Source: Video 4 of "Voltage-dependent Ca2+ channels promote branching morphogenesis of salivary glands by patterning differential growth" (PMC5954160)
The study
The authors culture submandibular glands from ICR mouse embryos, and epithelium isolated from them, and use drugs, staining and live imaging to test what L-type voltage-dependent calcium channels, ERK signalling and cell proliferation do in epithelial branching.

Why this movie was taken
It is a close-up live view of the outer part of a developing epithelial bud. The epithelium, from about embryonic day 13, was separated from its mesenchyme and grown in diluted Matrigel with EGF and Fgf7; no inhibitor is mentioned. A brief (up to 1 h) Hoechst 33342 stain was used to label mainly the nuclei at the bud periphery, so unlabelled areas are not necessarily free of cells. Left: Hoechst (white, nuclei), confocal. Right: phase contrast of the same field. The printed clock runs from 0 to 240 min, although the text describes a 3 h series; about 25 distinct images suggest roughly 10 min steps. The length of the scale bar is not stated for the movie.

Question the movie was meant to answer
How do the labelled outer nuclei and the outline of the bud change over time, if at all, and where?

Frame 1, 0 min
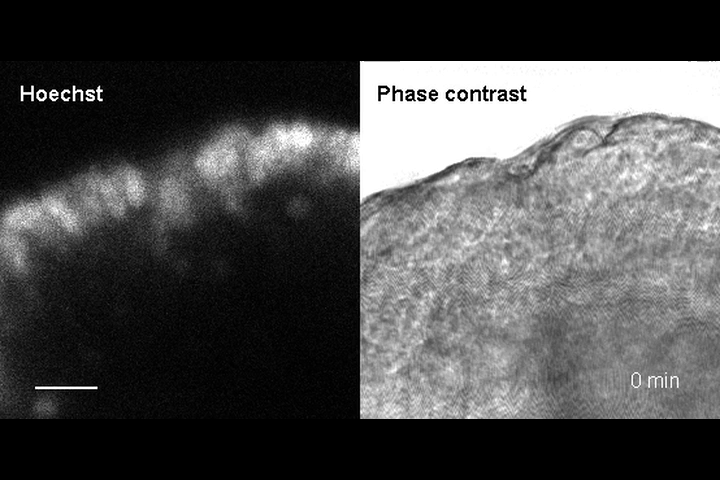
This is the outer rim of a mouse salivary bud, an epithelium growing without its mesenchyme. Added EGF and Fgf7 replace some of the signals the mesenchyme would supply, and Matrigel supplies basement-membrane proteins. From other work, such buds have an outer layer of columnar cells anchored to matrix around a less organised core of polymorphic cells (PMC3836695). The growth factors act partly through ERK to drive proliferation, while adhesion, motility and contraction shape the surface into buds and clefts. Any folding here must come from the epithelium and its matrix. The movie asks whether the outer nuclei and the bud outline change, and whether they do so everywhere or only at certain sites.

At the start, the outer cells form a continuous, crowded layer. Many of their nuclei are elongated roughly perpendicular to the surface, as expected for columnar cells. The core is packed with tissue in phase contrast, so its darkness in Hoechst mainly reflects limited dye penetration; a few faint nuclei do lie deeper. The surface is already uneven: a shallow dip separates two convex stretches, and the nuclei beneath it are dimmer and reach further inward. A narrower, V-shaped notch of similar depth marks the larger convexity, bridged by a fainter outer contour that probably lies outside the focal plane. Either could be an early cleft or just a surface fold; one frame cannot tell.

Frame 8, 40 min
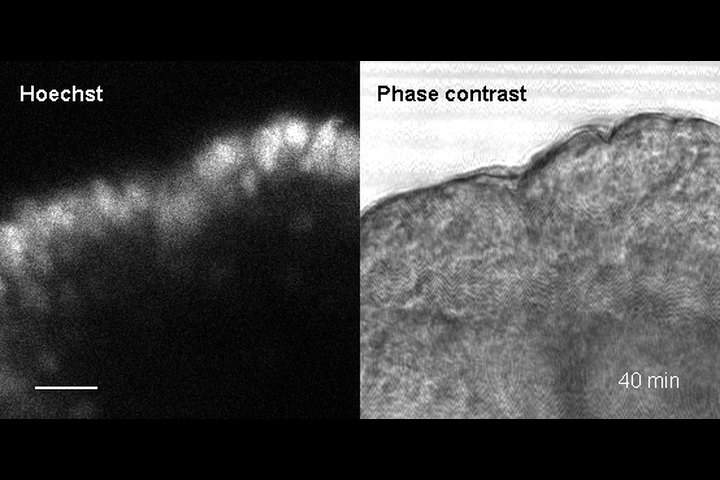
The epithelium is changing shape unevenly. Over 40 min the smaller convexity settles inward by about a sixth of the scale bar, most of it in the first 20 min, and the flank of the larger convexity beside the dip sinks with it. The larger crest holds or rises very slightly, so simple drift of the whole bud cannot explain this. Slight turning of the bud could contribute, but turning alone fits poorly because the settling is as strong beside the dip as at the far end. The dip now reads as a steeper step, and the notch on the larger convexity indents the outer contour as a crisp V. Both sites persist, which favours stable folds. Neither has clearly cut deep into the bud: a faint dark stub beneath the step at 20-30 min is diffuse again by 40 min, and doubled contours still bridge the dip.

The outer nuclei move with the surface and remain a continuous layer, still dimmer and set further inward beneath the dip. On the larger convexity they separate into more distinct bodies, suggesting small rearrangements or a shift in optical plane. No division is resolvable, and growth alone would not pull one stretch inward; local contraction or changed matrix adhesion is more likely, but neither is labelled.

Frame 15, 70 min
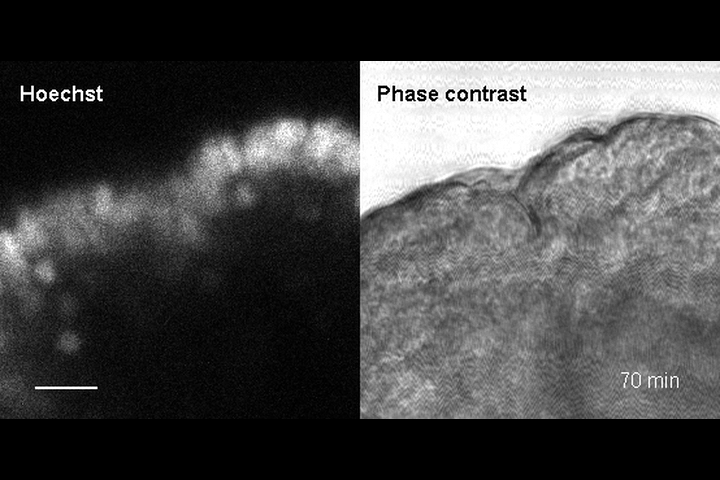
The bud now appears to be forming a true cleft at the step between the two convexities. A diffuse dark band appears in the tissue beneath the step by 50 min, persists at 60 min and resolves by 70 min into a sharp, curved line running inward from the surface. Its recurrence argues against flicker, although focus may explain its late crispness. Dim outer nuclei still extend inward beneath the step, as expected if the layer is folding rather than tearing. On the smaller convexity the inner contour sinks further beneath a thin outer one, perhaps matrix or out-of-plane surface. The notch on the larger convexity becomes shallower, so its earlier sharpening was not lasting progress.

A nucleus just beneath the larger convexity becomes rounder and shifts inward, while a deeper one beneath the smaller convexity moves outward. Cells are probably moving between layers; in other work, surface cells dive inward to divide and later reinsert, but no division is visible here.

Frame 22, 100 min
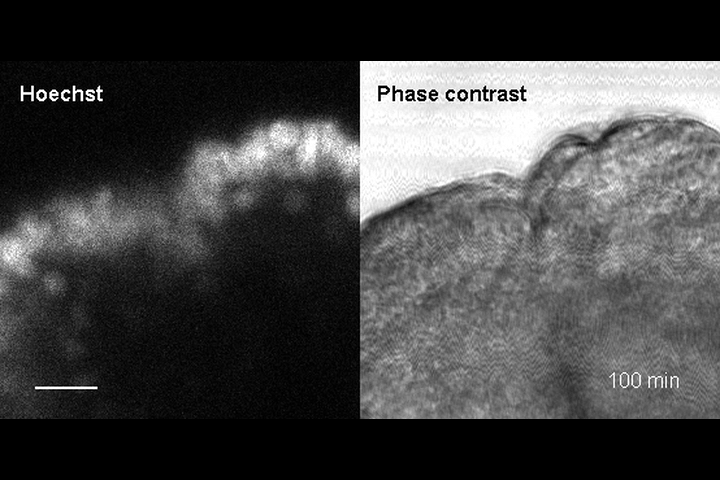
The epithelium is reshaping the existing fold into a better-defined cleft and rounding the tissue beside it. Over 30 min the flank of the larger convexity changes from a slope to a steep wall, while the curved line beneath the step persists in every image. Its inner tip does not clearly advance, so this is mostly steepening of the wall rather than deepening. The notch also sharpens again, making its shallowing at 70 min temporary and leaving a small rounded lobe between notch and cleft.

Outer nuclei now line much of the steep flank, extending inward beside the cleft, which supports bending of a continuous layer. Local contraction, matrix adhesion and cell rearrangement could all contribute; neither force nor matrix is labelled.

A narrow, bright nuclear body appears at the larger crest from 90 min. It could be condensed chromatin before division or a slim columnar nucleus in focus; no separation follows yet. Beneath the smaller convexity, one nucleus drifts slightly inward and a deeper one fades, probably leaving the plane.

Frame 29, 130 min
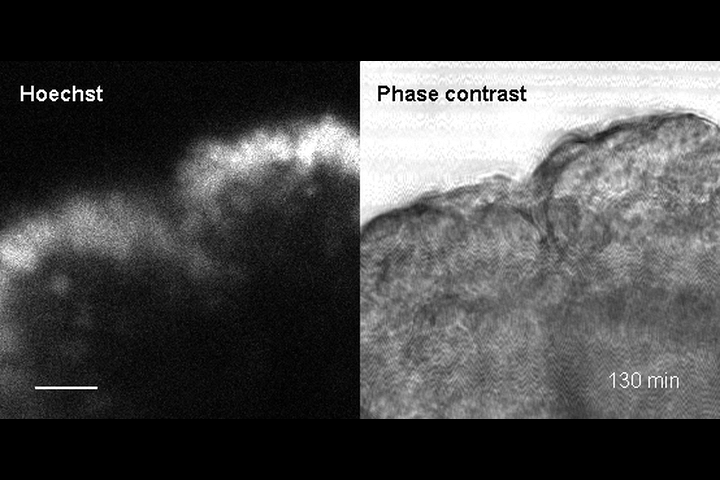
The epithelium is turning the fold into a cleft between two lobes, each with its own curved outer layer. The smaller convexity's inner contour rounds down into the cleft, most clearly from 120 min, and by 130 min it meets the larger lobe's wall in a Y-shaped junction. The dark line reaches slightly deeper, though part of that could be focus. A dim wedge opens between the two bands of outer nuclei, and the smaller lobe's band now curves further inward beneath its neighbour. This supports infolding of a continuous sheet, probably helped by matrix adhesion and local contraction, neither of which is labelled.

The notch, still clear at 120 min, flattens by 130 min, so the small lobe beside the cleft blends into the larger one. Only the main fold is progressing steadily.

The bright nucleus at the larger crest persists and merges visually with its neighbour without separating, which weakens the case for imminent division. The rounded nuclei beneath fade, probably through focus, as nuclear outlines blur generally.

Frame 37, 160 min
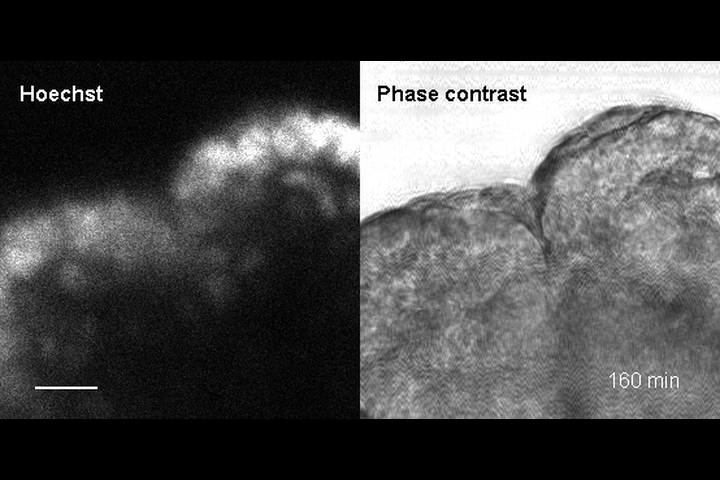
The epithelium is consolidating the main fold into a narrow cleft while the larger lobe rounds out. The two lobe walls, which met in a blurred Y at 130 min, form a clean, tapering wedge by 150 min, and by 160 min a thin line runs slightly deeper from its tip. The tissue below the earlier tip darkens in step from 130 to 160 min, which favours real infolding over a single change of focus. A thin outer contour still spans the cleft mouth, perhaps matrix or surface outside the plane.

The larger lobe's shoulder bulges outward, fastest in the last 10 min, and the notch no longer indents its outline. A dark oblique contour remains beneath the smooth shoulder, running from the notch's former place toward the crest. The fold may therefore be filled out, or survive outside the plane, rather than gone. Tissue expansion or cell rearrangement could drive the bulge, but its outer nuclei suddenly look more distinct, which suggests a shift in plane as well.

Beneath the crest, a single small bright body at 130 min is joined by a second at 140 min, each much smaller than an outer nucleus. They blur at 150 min, and a long curved nuclear band occupies that place by 160 min. Daughter chromatin, fragments of a dying cell, or parts of one curved nucleus could look like this; the sequence shows no convincing division.

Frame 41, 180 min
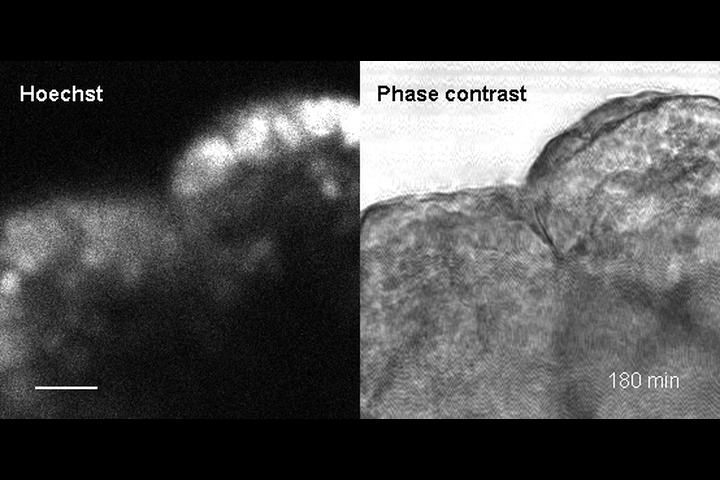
The larger lobe is swelling outward while the cleft base stays at about the same depth, so the cleft now separates the lobes mainly because tissue rises around it. The crest advances over 20 min by about a sixth of the scale bar, and its far side by up to a third, and the outer nuclei move with it. The smaller lobe's surface beside the cleft barely rises, although its far shoulder does, so simple drift of the whole bud fits poorly. A slow tilt remains possible, because the larger lobe's nuclei brighten while the smaller lobe's dim and blur, which bleaching would not do. Real expansion and a turn into the focal plane may both contribute.

The cleft mouth holds while its tip shifts beneath the larger lobe, turning a nearly upright wedge into a slanted line. The lobe probably bulges over an anchored base, though tilt could slant the line too. The oblique inner contour stays beneath the smooth shoulder, so the former notch still leaves a trace.

Gaps open between the larger lobe's outer nuclei, consistent with cells spreading or rearranging, or with sharper focus. Beneath them, the curved nuclear band shrinks to a compact body with a fainter partner, perhaps by leaving the plane; no division is resolvable.

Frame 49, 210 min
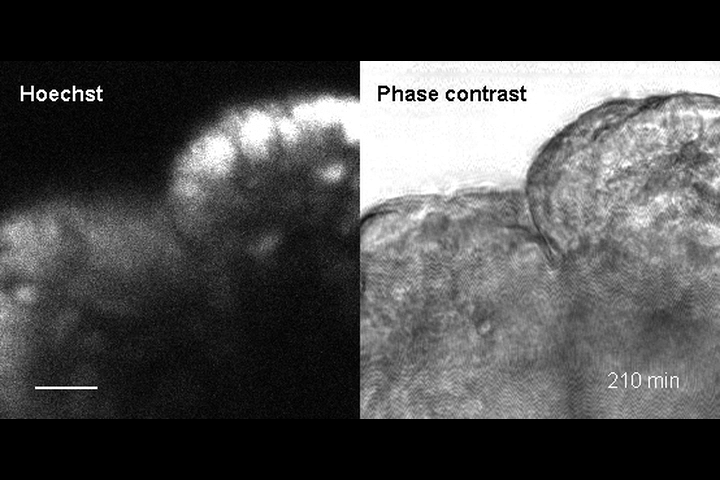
The larger lobe has stopped rising and is rounding out at its base, so the cleft now has a smooth, continuous epithelial wall. Its crest stays level, while its flank changes from a slope ending at the cleft mouth to a convex wall that curves back under to the tip, most clearly between 200 and 210 min. The smaller lobe's inner contour reappears and curves down to the same point. The tip barely deepens, within what focus could explain, which fits a lobe bulging over a held base; matrix adhesion or local contraction could hold it, but neither is labelled. The oblique contour beneath the shoulder persists, and by 210 min a shallow indentation shows near the crest, so the old notch may have survived out of plane.

Outer nuclei now extend further down this wall as a dimmer row, supporting a bent, continuous layer, although a plane shift could reveal nuclei already there. The smaller lobe's nuclei remain blurred and grow dimmer while the larger lobe's brighten, which again suggests some tilt.

Beneath the larger crest, an elongated nuclear body becomes compact and brighter by 200 min and moves slightly outward. It could be rounding before division, condensing in a dying cell or coming into focus; no separation is visible.

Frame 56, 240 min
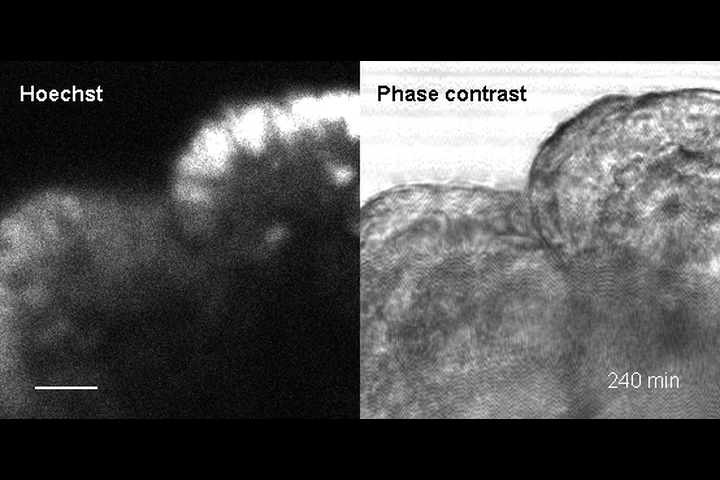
The epithelium is maintaining its cleft while both lobes become fuller. The smaller lobe, previously nearly still, rises into a smooth dome, by about a fifth of the scale bar along its far shoulder but hardly at all beside the cleft. The larger crest rises slightly. The cleft base stays at nearly the same depth, supporting expansion around a held base, although the doubled wall and blurred tip show that the plane has changed too.

The larger lobe's outer nuclei form a clearer row curving down its flank from 230 min, and the smaller lobe's shoulder nuclei also reappear. This strengthens the case for a bent, continuous layer, though focus may explain their sharpness.

The compact body beneath the larger crest persists without separating, so division remains unsupported. A deeper nucleus changes orientation and moves slightly outward, probably through local rearrangement.

Over 240 min, one initial dip became a lasting cleft without mesenchyme. The nearby notch did not follow it: its indentation smoothed out, and only a shallow one marks the larger lobe now, nearer the crest. Whether this is the same fold is uncertain. Matrix adhesion and contraction remain plausible but untested causes here.

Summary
This salivary epithelium, freed of mesenchyme, is supplied with Matrigel and growth factors. Known contributors to clefting include proliferation, cell-cell and matrix adhesion, and contraction (PMC3836695); none is measured here. At 0 min a crowded outer layer, many of its nuclei elongated perpendicular to the surface, covers two convexities separated by a shallow dip. By 40 min the smaller convexity and the flank beside it settle inward while the larger crest holds, steepening the dip. A line runs inward from it by 70 min. By 130 min the dip has become a cleft between two curved bands of outer nuclei, and its tip reaches deeper until about 160 min. A nearby notch, after sharpening and relaxing, flattens and leaves the outline by 160 min, though an inner contour persists and a shallow indentation shows nearer the crest from 210 min. The larger lobe swells, its crest rising mainly between 150 and 180 min and its flank rounding over the cleft by 210 min, while the tip barely deepens. By 240 min its outer nuclei curve down the cleft wall and the smaller lobe's far shoulder has risen back to its starting height, while its side by the cleft stays low. The epithelium thus first folds inward, then expands around the fold. Focus and probably tilt affect the details, but the cleft itself persists through them.

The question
The movie answers this partly. It clearly shows that the outline changes locally: the initial dip becomes a lasting cleft (0, 70 and 130 min), and the larger lobe bulges beside it (180 and 240 min). The height step from the larger crest to the smaller lobe's surface beside the cleft roughly doubles, from about 0.8 to 1.5 scale-bar lengths. The outer nuclei follow this surface. They begin as a nearly continuous band, separate into two bands at the cleft by 130 min, and line the larger lobe's rounded flank by 240 min. Dim staining and blur leave the smaller lobe's cleft wall, and the nuclei at the cleft base, uncertain. Individual cells cannot be followed reliably, no division is resolved, and a single plane of one bud cannot reveal the cause of folding.

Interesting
1. Cleft formation seems to have two overlapping phases. Until about 140 min the smaller lobe sinks while the larger crest nearly holds; from 150 min the crest rises instead, and after about 160 min the cleft base stays put. The base may be anchored while the outer layer expands. Confidence is moderate, because the plane shifts. Three-dimensional imaging with matrix beads and labelled membranes, plus integrin or myosin inhibition in each phase, would test it.

2. Two neighbouring indentations of similar starting depth meet different fates: the dip becomes a cleft, while the notch sharpens, relaxes and leaves the outline, with only a shallow indentation nearby at the end. A published scheme places stabilisation, involving integrin signalling, before clefts progress (PMC3836695), so a fold may need matrix to last. I am fairly sure that only the dip progressed; whether the notch closed or moved out of plane is uncertain, and the mechanism is a guess. Three-dimensional imaging of labelled fibronectin or collagen IV across many buds could show whether accumulation precedes persistence.

3. The larger lobe's outer nuclei look more distinct and separated from about 160 min, but they also brighten until many saturate, while the smaller lobe's nuclei dim. Bleaching would dim both, so the bud has probably tilted; some spreading of the layer is still possible. Beneath the crest, a pair of small bodies at 140 min, a curved band at 160 min and a compact bright nucleus by 200 min could be division, death or changing optical sections. Confidence is low. Sparse nuclear and membrane reporters, tracked in three dimensions with a caspase reporter, would distinguish these.

